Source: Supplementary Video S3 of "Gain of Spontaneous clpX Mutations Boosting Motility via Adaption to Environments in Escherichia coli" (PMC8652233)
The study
The authors start from CY598, a weakly motile E. coli K-12 strain (NCM3722 with its defective flagellin gene fliC replaced by the working MG1655 version). They incubate it on soft agar, pick isolates from the swimming zones that appear, and compare these with the parent.

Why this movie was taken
Videos S1-S3 go with the swimming-speed comparison of CY598 and two isolates, CY706 and CY708. By file order this is probably CY708; no strain name is printed and the caption gives none. Early exponential phase cells were diluted in fresh medium under a cover glass (channel 15-20 µm deep) and filmed with a 10x phase-contrast objective at 10.06 frames per second; 302 frames would be about 30 s. Single panel. The display is software tracking output on a darkened background: coloured lines are single-cell trajectories, with rainbow colour showing tracking time, not a fluorescent marker. Trajectories shorter than 302 frames were set to be deleted. Scale bar 100 µm.

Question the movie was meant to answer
How do individual cells of this strain move in liquid, and how far and how fast?

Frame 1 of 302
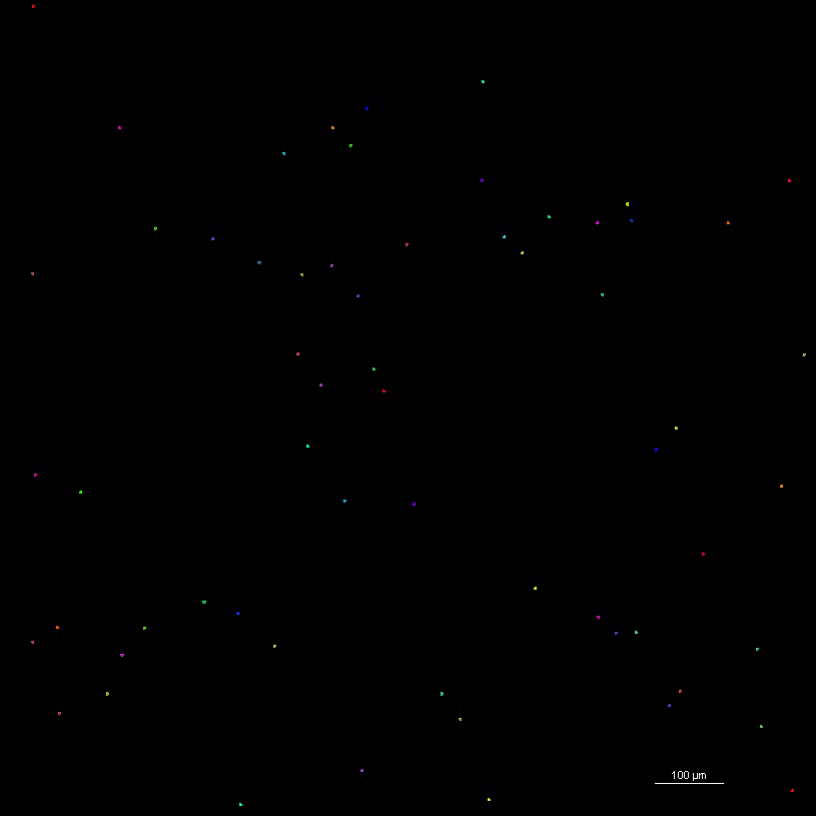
The system is a population of E. coli suspended in a shallow layer of fresh medium, each cell potentially driven by several rotary flagellar motors. In well-studied E. coli, ion flow through stators spins each motor. Counterclockwise rotation bundles the FliC filaments and pushes the cell through a run, while a clockwise switch loosens the bundle and reorients the cell in a tumble. The chemotaxis pathway, through CheY-P, sets how often this happens.

The parent, CY598, has a working fliC but swims weakly, so filament protein alone is not enough; flagellar gene expression, motor number or motor output may limit it. This isolate, probably CY708, came from a swimming zone on soft agar. The movie tests whether its individual cells swim, how fast, and with what turning.

At this starting moment about 60 tracked cells lie scattered over a field roughly 1.2 mm wide, mostly tens of micrometres or more apart, so swimming paths should be set mainly by each cell's own motors rather than by crowding. Each is only a point with no path behind it, so swimmers cannot yet be told from cells that merely diffuse. If the length filter worked, cells that swam out of view or focus are missing, which could under-represent the fastest swimmers.

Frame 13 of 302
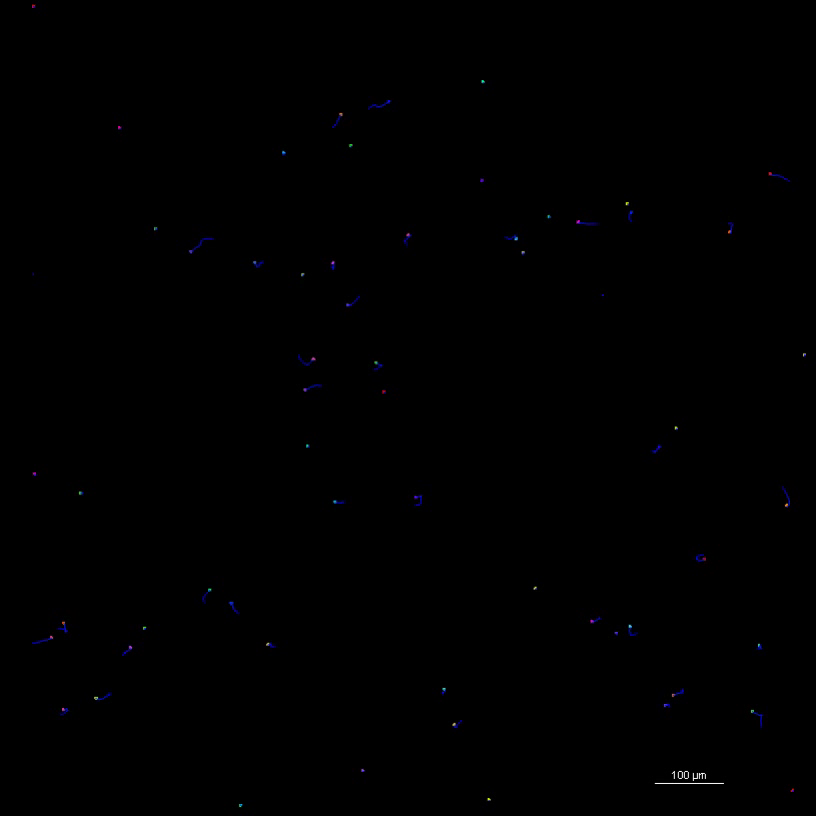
In roughly 1.2 s, over half the tracked cells have become recognisable swimmers. The farthest-moving have gone about 30-37 µm, a net speed near 25-30 µm/s. A non-motile E. coli should diffuse only 1-2 µm in that time, so flagellar motors must be driving these displacements. Neighbours head in different directions, which argues against flow through the channel.

Some swimmers hold a nearly straight course, as expected of a cell running behind its filament bundle. Others bend or turn sharply: one near the middle of the field hooks back on itself, and so has little net displacement despite moving. Such sharp turns fit tumbles from clockwise motor switching, though ten frames per second barely resolves a typical 0.1 s tumble. Gentler bends could come from rotational diffusion or nearby glass.

About two dozen cells have hardly moved. They may be stuck to the glass, lack working flagella or be non-cell particles; the tracks cannot separate these. Motility is therefore uneven, even if the isolate is genetically uniform.

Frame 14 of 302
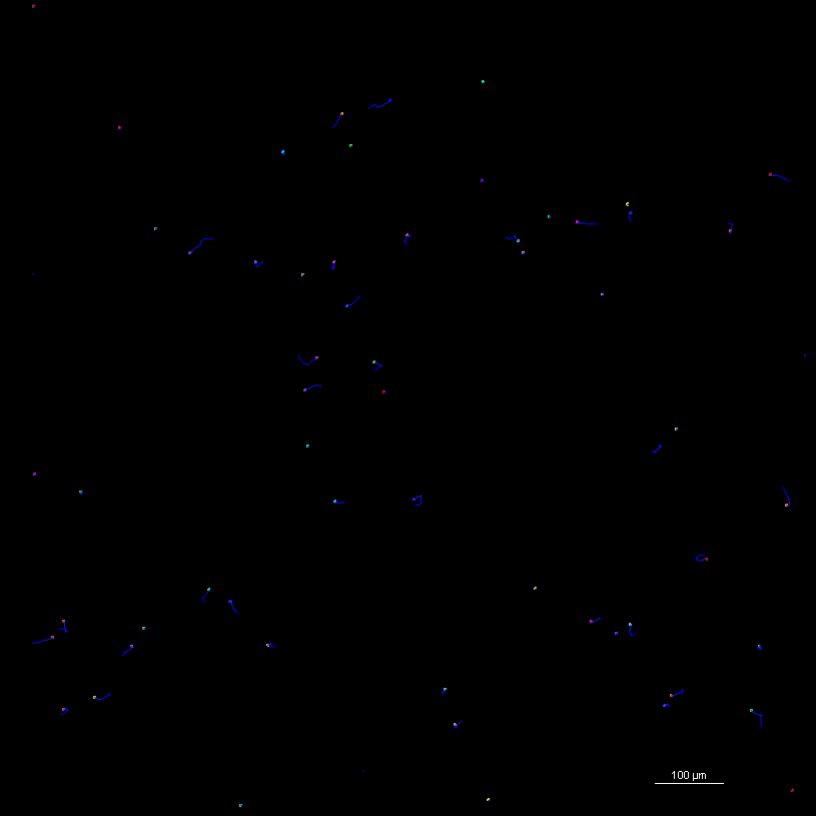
The motors kept the swimmers going for one more 0.1 s frame, with no change in the population's behaviour. Several cells advanced about 2 µm, close to the display's resolution but in keeping with the 20-30 µm/s estimated earlier. The cell that had hooked back near the middle of the field continued on its new heading, so its motors still gave thrust after the turn.

A swimmer in the upper middle moved roughly 3-4 µm, bending away from its earlier course, while a cell about 17 µm away stayed put. A local reorientation, possibly a tumble, explains this better than flow, though one step cannot exclude a smoother bend or tracking jitter.

The stationary cells remained in place. A few of their markers brightened or faded where they were, so this is not evidence of cells arriving or leaving.

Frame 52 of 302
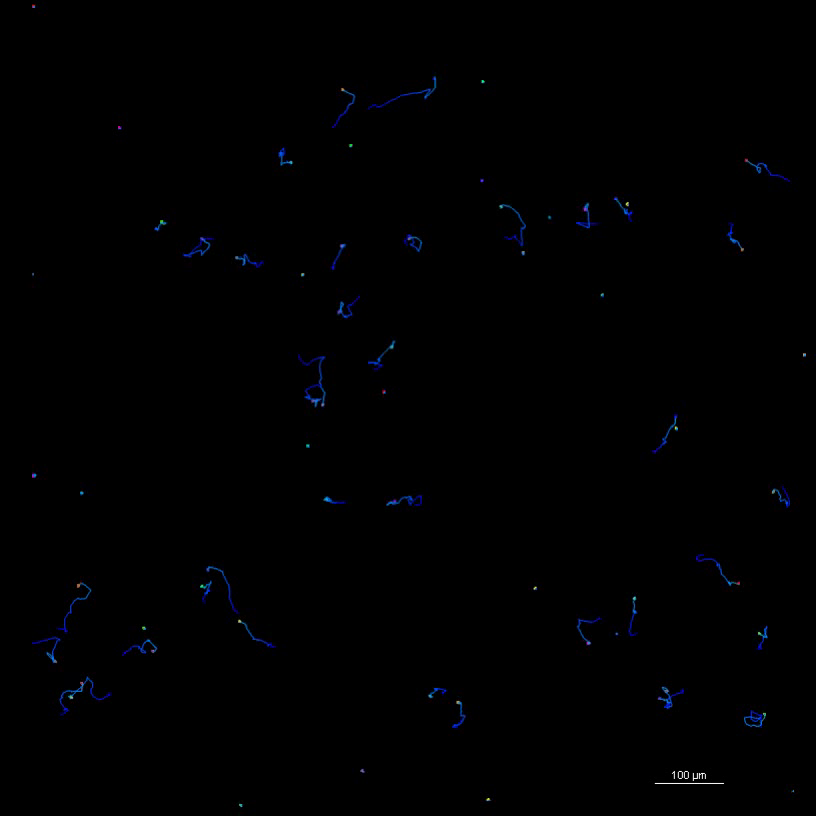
The swimmers now behave as run-and-tumble walkers: their motors keep supplying thrust, but repeated turns limit net spread. Near the top of the field, one cell ran about 90 µm in the first 2.8 s (just over 30 µm/s), then lingered and left on a sharply different heading. This sequence fits clockwise switching that loosens the bundle, followed by re-bundling. Many others zigzagged or looped within about 50 µm of their starts. Most headings remain unrelated, again arguing against flow.

One cell near the lower-right corner traced a loop about 30 µm across, which could reflect swimming near glass or several turns. Two cells left of centre advanced and then stayed nearly in place for roughly 2 s, perhaps through prolonged tumbling or brief surface attachment.

A few late or slow movers have now gone 10 µm or more. About two dozen objects have stayed fixed since the start.

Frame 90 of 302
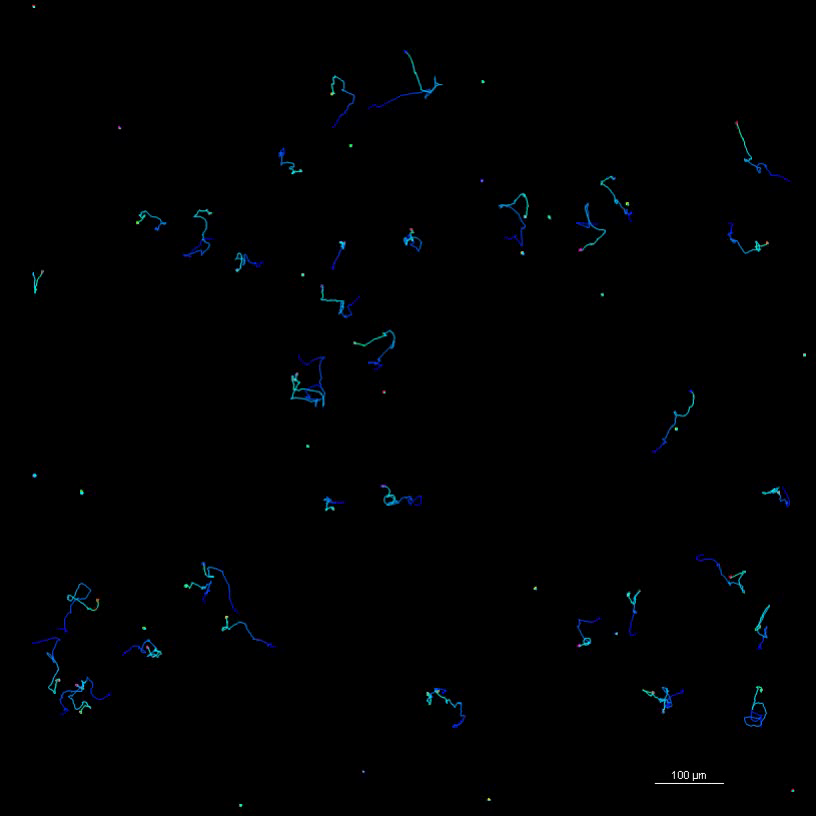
The swimmers keep alternating between sustained thrust and reorientation, so path length grows much faster than net spread. The upper-field cell that had lingered turned back and then ran about 60 µm at roughly 25-30 µm/s, and a swimmer near the upper right made a similar run. Full speed therefore returns after turning, as expected if the flagella re-bundle, whereas many others folded back within a few tens of micrometres.

The looping cell near the lower-right corner left its circle on a fairly straight course. This fits temporary swimming near glass, though repeated turns remain possible. One halted cell left of centre resumed short, slow movements, so its pause was not permanent.

At the left edge, a previously fixed cell moved about 25 µm and then sharply reversed, perhaps after detaching, unless tracking switched to a passing swimmer. The other two dozen fixed objects shifted by no more than about 1 µm; free diffusion should usually move them farther, so most are probably attached.

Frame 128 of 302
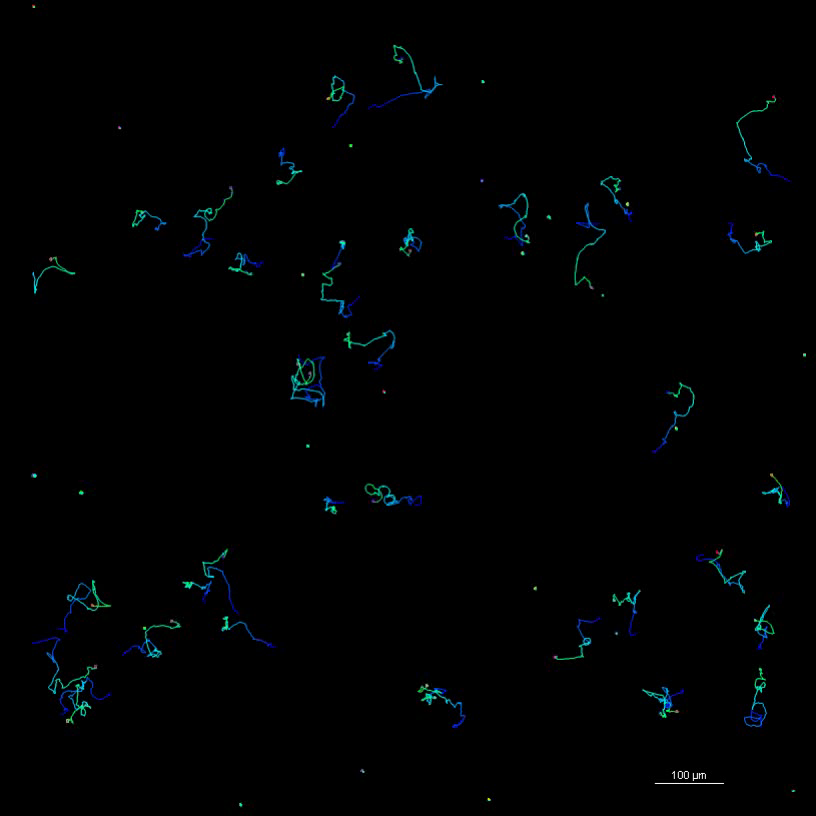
Motor-driven swimming continues without evident fatigue, but reorientation keeps resetting direction. The left-edge cell makes this clear: it ran about 45 µm at roughly 30 µm/s, turned back sharply, then retreated about 40 µm at nearer 20 µm/s. Such sustained swimming means it is now an active cell, although its earlier release remains unproven. In other work, E. coli can reverse by re-forming its flagellar bundle at the opposite pole; an unusually large-angle tumble is also possible here.

In the upper left, a swimmer lingered in a tight curl, then left at just over 20 µm/s, consistent with renewed bundling. Meanwhile, two overlapping swimmers left of centre traced rounded loops about 20-35 µm across, counterclockwise as displayed, while a third below them drew a smaller one, about 20 µm across, clockwise. Such smooth curvature suggests hydrodynamic attraction to nearby glass rather than tumbling alone. In other work, *E. coli* circles clockwise along a solid wall seen from the liquid side (PMC4438609, PMC12442700), so opposite senses would fit cells against opposite faces of this thin layer, though depth is unknown. These loops hold active cells near their starting areas. The fixed population remains largely immobile, supporting attachment.

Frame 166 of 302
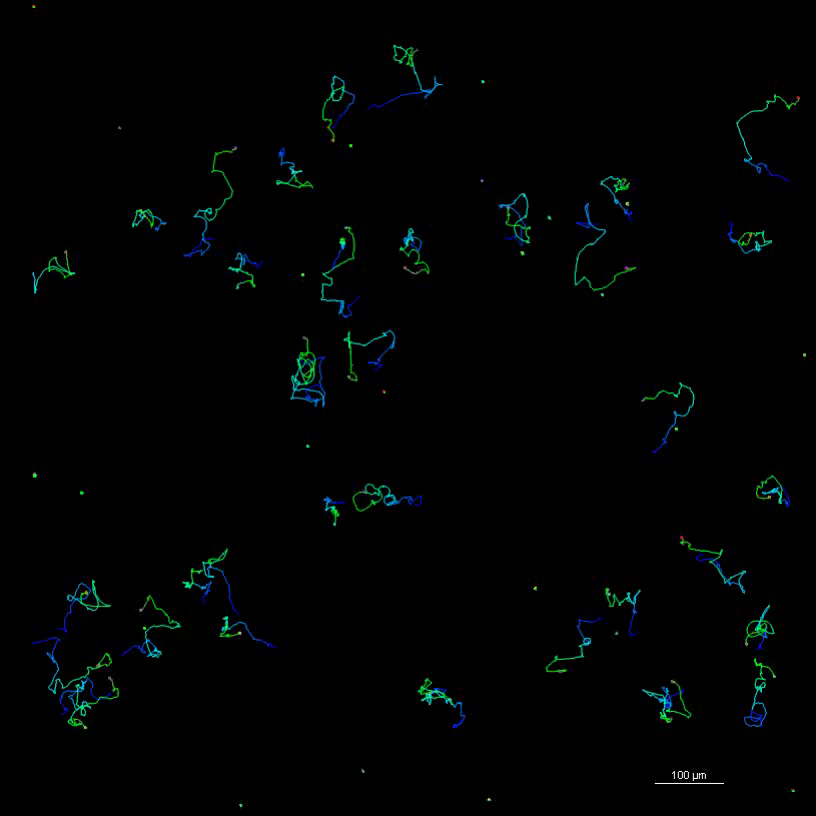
Flagellar motors still give sustained thrust about 16 s in, but turns and near-circular swimming keep erasing net travel. Right of the upper middle, a swimmer covered about 70 µm along a gentle curve at just over 20 µm/s, then doubled back. Near the centre, another left its tangled turning spot, ran almost straight for about 60 µm and hooked at the end, as expected for bundled thrust followed by reorientation.

Of the two overlapping swimmers left of centre, one retraced elongated loops and then escaped beyond them, while its neighbour kept looping. The swimmer below drew a new, larger loop just under 30 µm across, again clockwise as displayed. In other work, rotation of the body and flagella near glass bends *E. coli* into circles; a surface effect is therefore likely, and escape shows trapping can be temporary.

One early runner in the upper left of centre has stayed nearly fixed for many seconds, favouring attachment over prolonged tumbling. The other fixed objects show no clear new swimming.

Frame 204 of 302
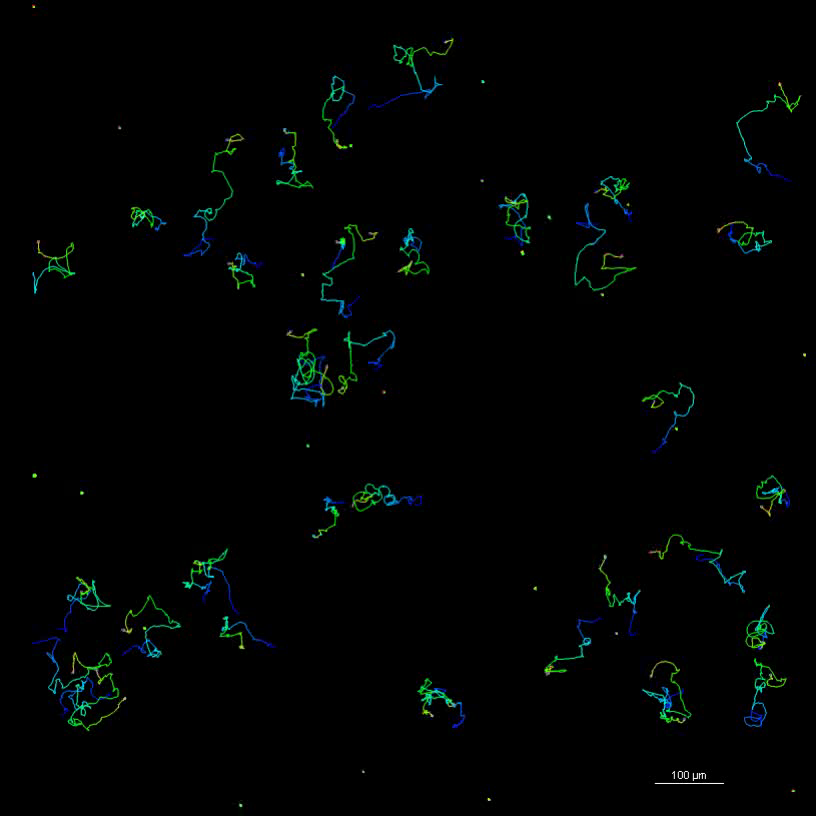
The swimmers still convert motor torque into thrust about 20 s in, and runs remain broken by turns. Near the top, one cell left its turning spot and made about 45 µm net progress in 3.8 s, while a lower-left swimmer swept a gentle arc at nearly 20 µm/s. By contrast, the fast swimmer right of the upper middle doubled back about 45 µm, then bent twice more. A swimmer near the upper-right edge also reversed sharply. These abrupt changes fit clockwise switching and re-bundling, but flagella are not resolved.

Tight turning also continues near the centre, where the cell that had hooked curled within about 25 µm. The looping swimmer below it broke its circle and doubled back inside it, so whatever bends its path, probably glass, does not prevent sharp turns. Of the two overlapping swimmers left of centre, one has moved well beyond the loops while the other has left them along a new curve beside them.

The early runner that had halted is no longer fixed: in the last half-second or so it edged about 10 µm from its resting spot. Release from brief attachment or a re-formed bundle could explain this.

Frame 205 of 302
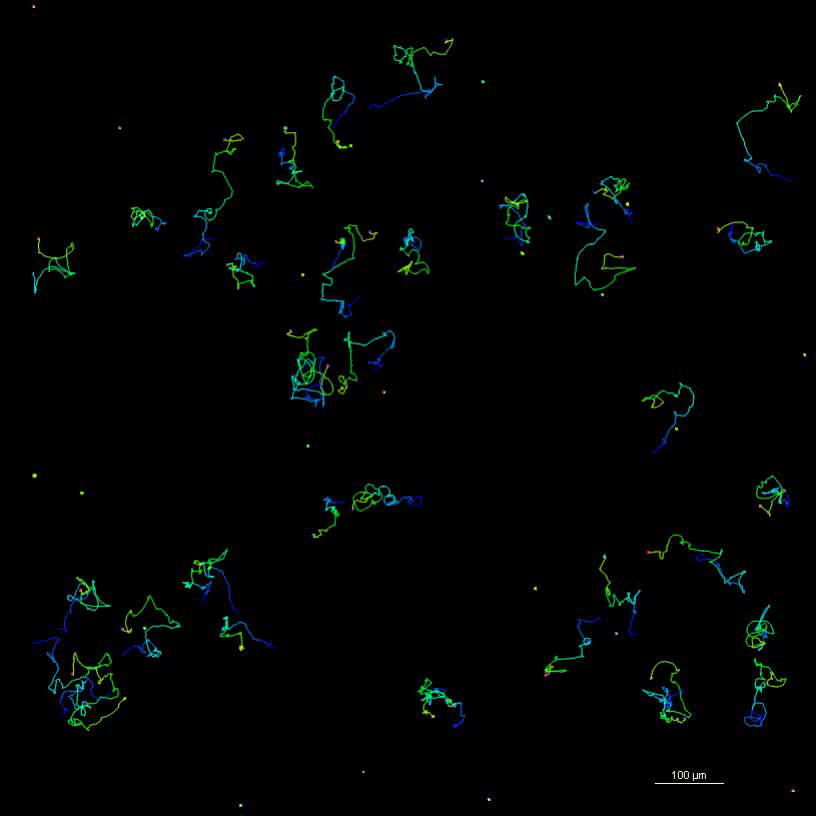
The swimmers' flagellar motors probably kept running through this 0.1 s step, but the population's behaviour did not visibly change. A cell at 20-30 µm/s should advance only 2-3 µm in that time. The swimmer heading away at the right of the lower field extended its path by about that much, in keeping with continued bundled thrust.

In the upper middle, the cell already in a tight bend shifted by a few micrometres across its last heading, which could be part of a tumble. The fast swimmer that had doubled back barely moved, perhaps slowed by its own reorientation. Single steps this small are close to tracking error, so neither case shows a motor switch by itself.

The early runner that had halted remains off its resting spot, so its release was not a one-frame flicker. The other fixed objects stayed where they were, which adds little to the case for attachment over so short a time.

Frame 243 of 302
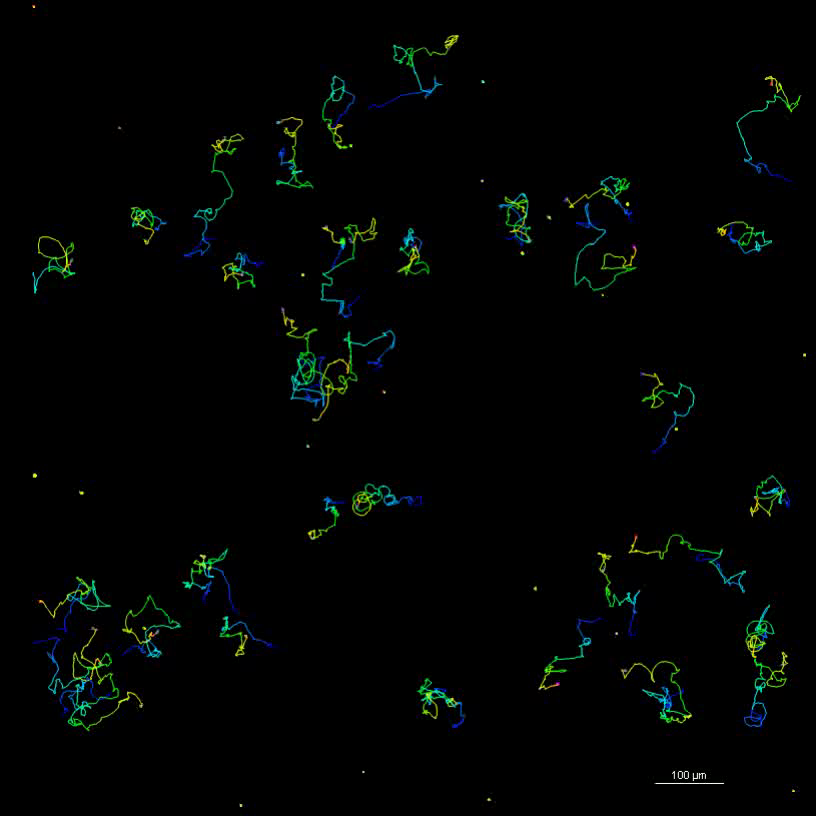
Flagellar thrust has returned in a cell that seemed to have given up. The early runner left of the upper middle, halted for many seconds before it began to edge away, is now about 30 µm from its resting spot; most of that came in the first 2 s or so, and it then lingered again. Release from temporary attachment is the likeliest reading, though a revived motor or reorganised bundle is possible.

The swimmer near the centre traced a circle about 25-30 µm across over its earlier loop, but now counterclockwise as displayed, where the earlier loop had been clockwise. One near the lower-right edge circled clockwise after starting with counterclockwise loops. *E. coli* keeps one sense of circling at a given solid wall (PMC4438609), so a reversed sense would fit a cell crossing this thin layer to the other glass face. Repeated tumbles could mimic part of this, and depth is not measured.

Elsewhere, runs and turns still alternate: a cell right of the upper middle left its tangle for about 45 µm, while the top swimmer curled within roughly 20 µm after its long run. Most other fixed objects remain in place.

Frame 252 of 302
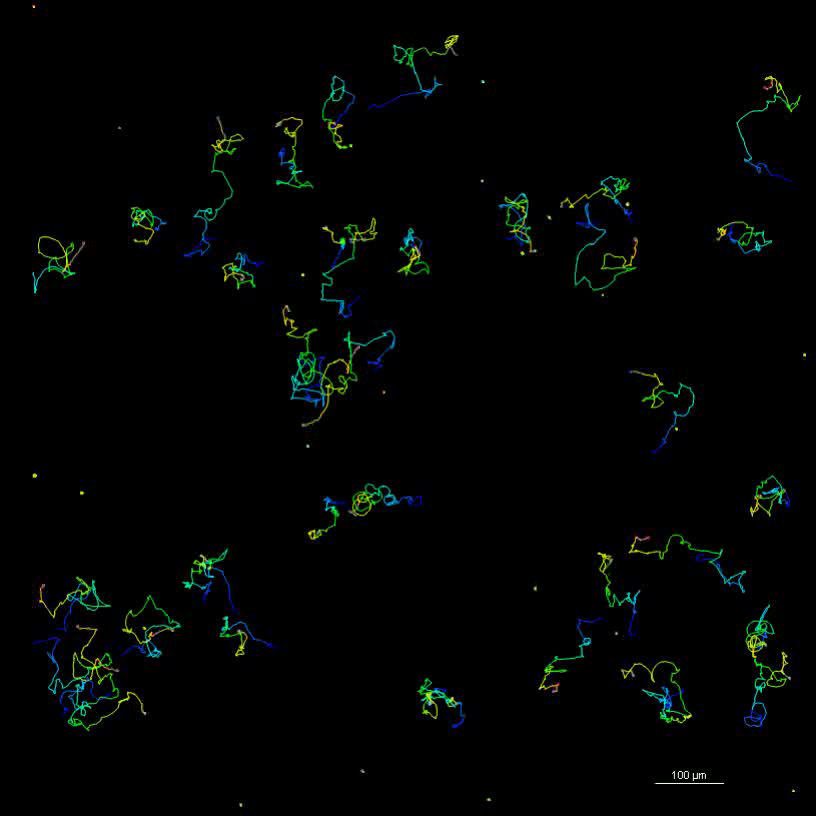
Flagellar thrust is renewing runs across the population after about 25 s, with several turning cells breaking out together but in unrelated directions. In the 0.9 s interval, a left-edge swimmer and the upper-left cell that had been turning tightly each made roughly 30 µm net progress. This is at or slightly above the 25-30 µm/s of the opening seconds, consistent with intact motor output and re-bundled filaments. Two lower-left neighbours ran about 25 µm in opposite directions, again arguing against flow.

Turning remains part of the cycle: in the lower right, a swimmer bent abruptly onto a new course, as a tumble could produce. In the lower left, another advanced about 20 µm in the first half-second or so, then nearly stopped.

The cell circling near the centre swam about 10 µm outside its loops, almost stopped for a few tenths of a second, then set off on a heading about 100° away. A brief stop with a sharp turn fits a tumble, and in other work tumbles are the main way *E. coli* leaves a surface (PMC12442700), but it has not yet clearly escaped. The released early runner still lingers, and most fixed objects remain in place.

